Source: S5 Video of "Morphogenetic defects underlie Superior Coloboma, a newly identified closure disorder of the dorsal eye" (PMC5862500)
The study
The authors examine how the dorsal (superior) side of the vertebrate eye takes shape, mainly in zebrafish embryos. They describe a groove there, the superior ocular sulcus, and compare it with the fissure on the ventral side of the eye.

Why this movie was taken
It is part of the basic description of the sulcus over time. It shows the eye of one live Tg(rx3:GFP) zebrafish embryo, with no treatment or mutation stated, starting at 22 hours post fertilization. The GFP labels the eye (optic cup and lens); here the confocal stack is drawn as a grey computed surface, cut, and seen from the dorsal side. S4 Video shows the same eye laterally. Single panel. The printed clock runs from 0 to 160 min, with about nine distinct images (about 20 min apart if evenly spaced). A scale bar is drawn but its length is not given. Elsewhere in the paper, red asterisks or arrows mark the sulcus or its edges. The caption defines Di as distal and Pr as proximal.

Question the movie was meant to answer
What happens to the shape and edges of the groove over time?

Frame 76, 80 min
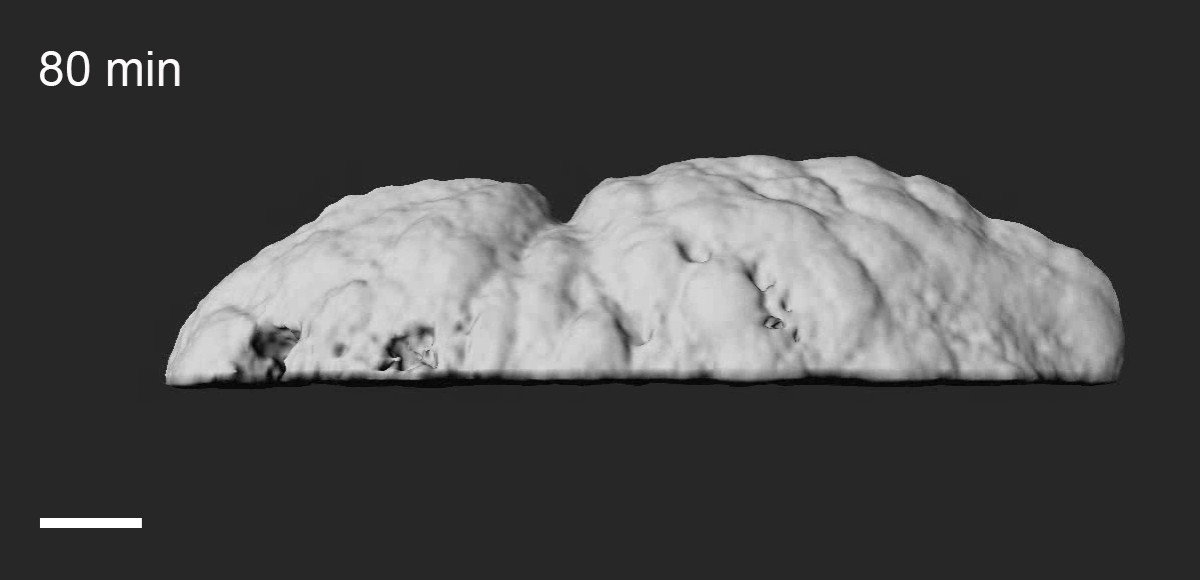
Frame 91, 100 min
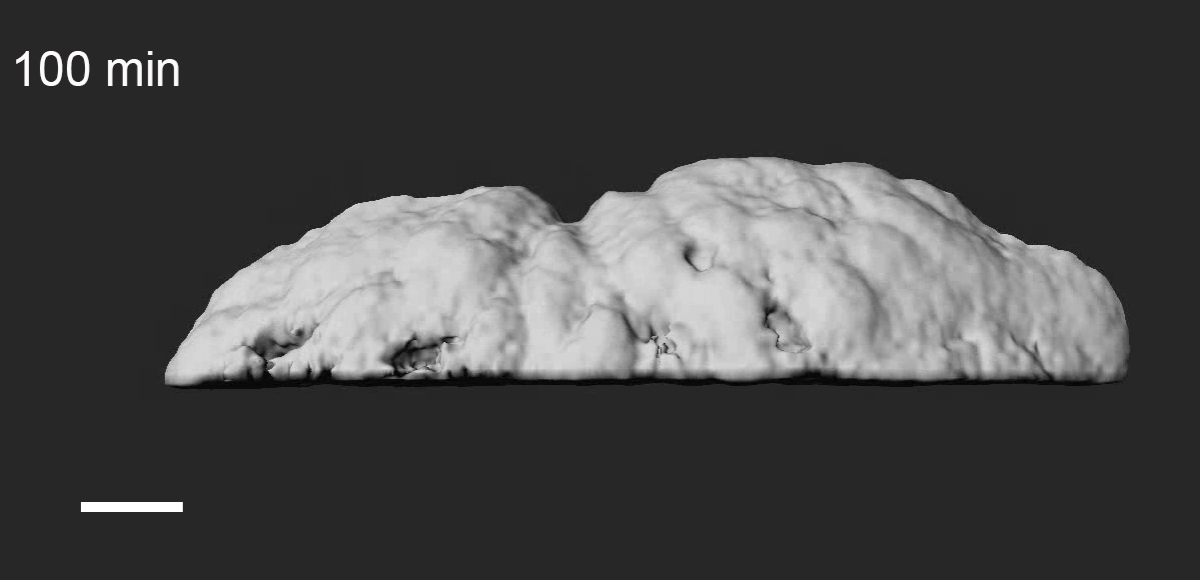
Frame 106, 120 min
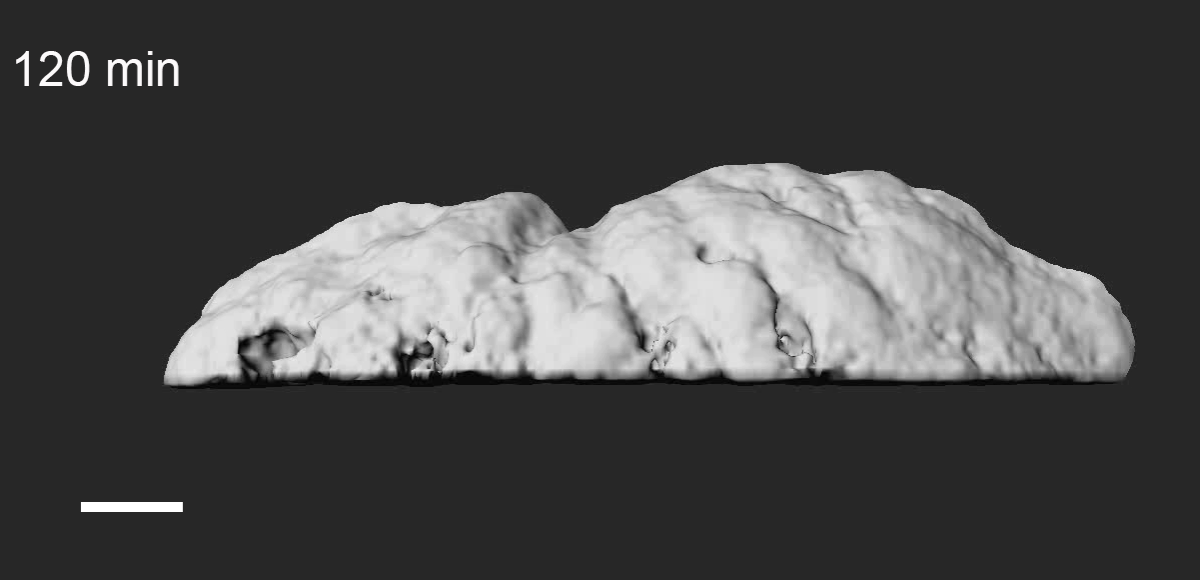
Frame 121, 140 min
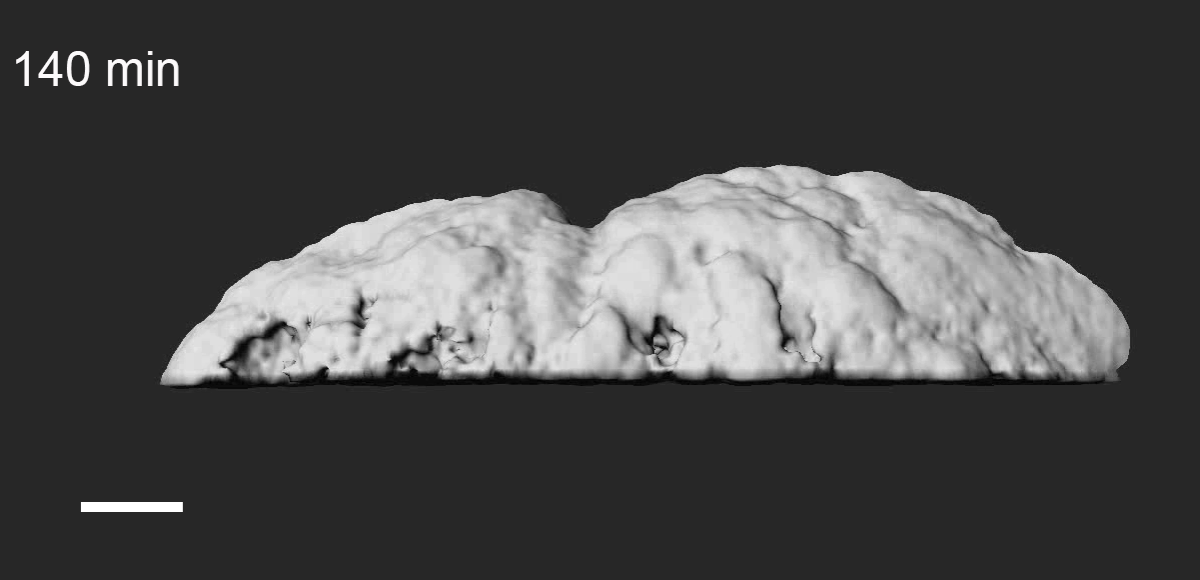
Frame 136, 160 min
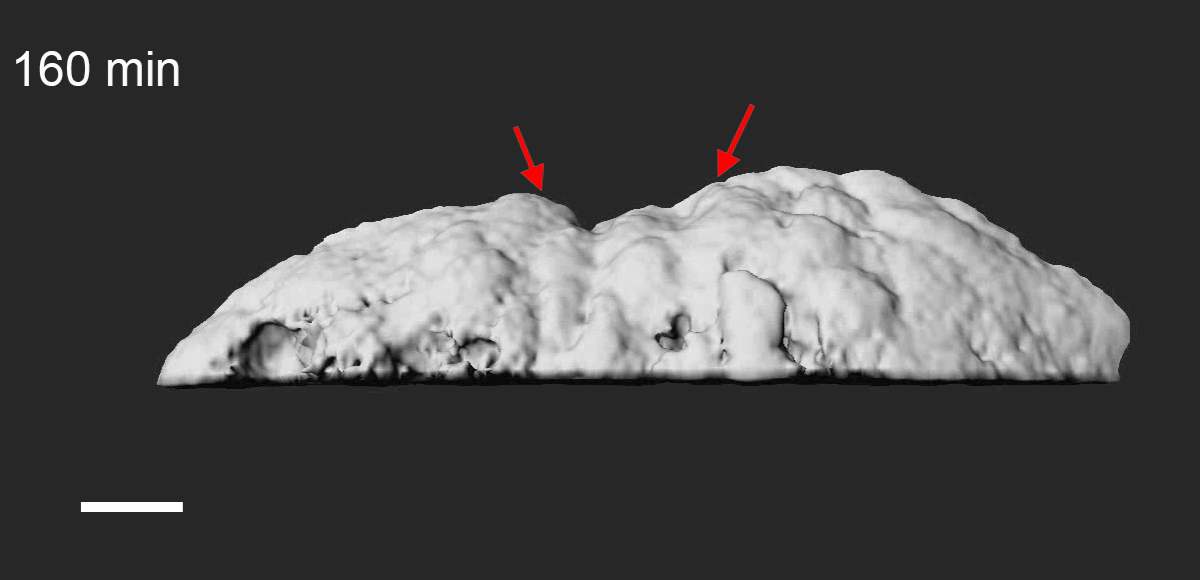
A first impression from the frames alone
The sulcus opens mainly from one side: the larger lobe's margin slackens while the smaller lobe's lip stays comparatively steep. Seen: from 80 to 160 min the larger lobe's steep wall becomes a shelf, then a long slope, then a broad shelf. The smaller lobe's lower edge fluctuates and keeps much of its slope. The background describes one groove with two edges and gives no reason for one side to do most of the widening. Other work describes rim flow on both the nasal and temporal sides, leaving a static dorsal pole. Inference: unequal flow, stiffness or flattening on the two sides could make opening one-sided. Rotation about an in-plane axis could also flatten one shoulder.

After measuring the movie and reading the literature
Fish eye groove flattens mainly on one side
In one dorsal view of one live zebrafish eye, the short-lived groove on top of the eye becomes a wide trough mostly because the upper bank on the larger lobe turns into a long ramp, but a side view of the same eye and measurements in a second fish did not confirm that the opening is one-sided.

The superior ocular sulcus is a short-lived groove in the dorsal rim of the zebrafish optic cup. The paper reports that it turns from narrow to wide without fusing. The first reader noticed that in this dorsal view one bank seems to do most of the widening.

The tests that would make this general did not support it. In the side view of the same eye, the authors' final arrows lie about equally far either side of the crease. In the only other embryo whose edges could be followed (S3), the arrows move unequally, about 48 px on the left and 14 px on the right relative to the lens, but a kymograph shows the left-side lines present from the start and shifting in parallel with the right edge. S9 is masked by a vessel and S6 is a single time point. The count is therefore 1 of 1 eye in dorsal view, with no independent measured repeat.

Within that eye the asymmetry is plain, but confined to the upper bank. With tilt removed, the larger lobe's half-width at 75% of groove depth grows from 47 px to 93, 107, 90 and 124 px in the last four stills, while the smaller lobe's stays at 28-38 px. At half depth it is strong in only two of those four, and near the floor it is absent. The larger lobe's wall slope falls from 57 degrees at 80 min to 14 at 160 min; the smaller lobe's fluctuates and ends at 41, itself shallower than at the start. Roll of the outline does not explain this: it is too small and acts the wrong way. Pitch about the nasal-temporal axis remains possible, because a silhouette shows only the most distal tissue along each line of sight.

The view is drawn distal up, so left and right swap relative to the side view; the opposite groove drift in the two movies agrees. In the paper's labelled lateral views nasal is left, so the ramping bank is probably nasal. That is inference; these movies carry no nasal or temporal label and surface landmarks did not confirm the swap.

No cause was tested. Published work describes flow round both rims leaving static poles and links the dorsal pole to this groove; in the passages read, neither compares its two banks. The source prints similar stills without comment on the unequal slopes and draws a nearly symmetrical model. What is left as new is a separate measurement of two banks in one eye. The deciding test is sections at fixed depths through the original stacks of several eyes, registered to lens and ventral fissure, with tracked nuclei.

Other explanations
1. Silhouette or viewing effect (about 40%). A dorsal silhouette shows only the most distal point along each line of sight; pitch about the nasal-temporal axis, or a different part of the lobe becoming the skyline, could make the ramp. For: single projection; S4 arrows symmetrical; asymmetry absent near the floor. Against: S4 outline shows little rotation about the optic axis (0 to -0.5 deg to 140 min, 2.5 deg at 160; coarse), but this does not test pitch. Crease minus centroid is 3-11, 4-17 and -9 to 25 px in the three rows measured, so only roughly constant.
2. Surface-threshold or GFP loss (about 7%). Pits grow and height falls 227 to 209 px. Against: the pits are at least as bad on the smaller lobe. Changing my outline threshold does not test the original surface threshold.
3. In-plane roll (about 3%). Bridge tilt goes from 2.1 to 5.8-6.7 deg, in the direction that would steepen the larger lobe's wall. Synthetic roll of the 0-min outline by up to 6 deg gives a larger-lobe half-width of 29-41 px at +30 px; observed 92 at 160 min.
4. Both margins retreat equally: contradicted by this outline, but allowed by the S4 arrows, and the model in Fig 10 is drawn so.

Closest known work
Nearest: PMC5862500 (source, opened, passages and figures): same groove, same narrow-to-wide change, same stills. Left as new: only a separate measurement of the two banks in one eye.
PMC4337729 (opened, passages): epithelial flow round nasal and temporal rims, static dorsal and ventral poles. A possible cause; nothing on unequal opening of the dorsal groove in the passages read.
PMC6395882 (opened, passages): nasal and temporal margins of the ventral fissure form differently; says the static dorsal pole causes the 'dorsal fissure'. Asymmetry is ventral, not dorsal.
PMC7044464 (opened, passages): nasal optic cup defects without neural crest; nothing found on the dorsal groove.
PMC2751823, PMC4712879 (search abstracts only): earlier nasal-temporal movements and patterning.

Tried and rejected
In-plane roll (rejected: wrong direction and too small). My outline threshold (rejected as a cause). Rotation about the optic axis (little until 140 min, coarse). S3 kymograph as an independent test (came out against separate left-edge retreat). S4 arrows as a test in the same eye (came out symmetrical). S9 edges (hidden by vessel). S6 (static). Matching surface pits between S4 and S5 to prove the left-right swap (no clear landmark).

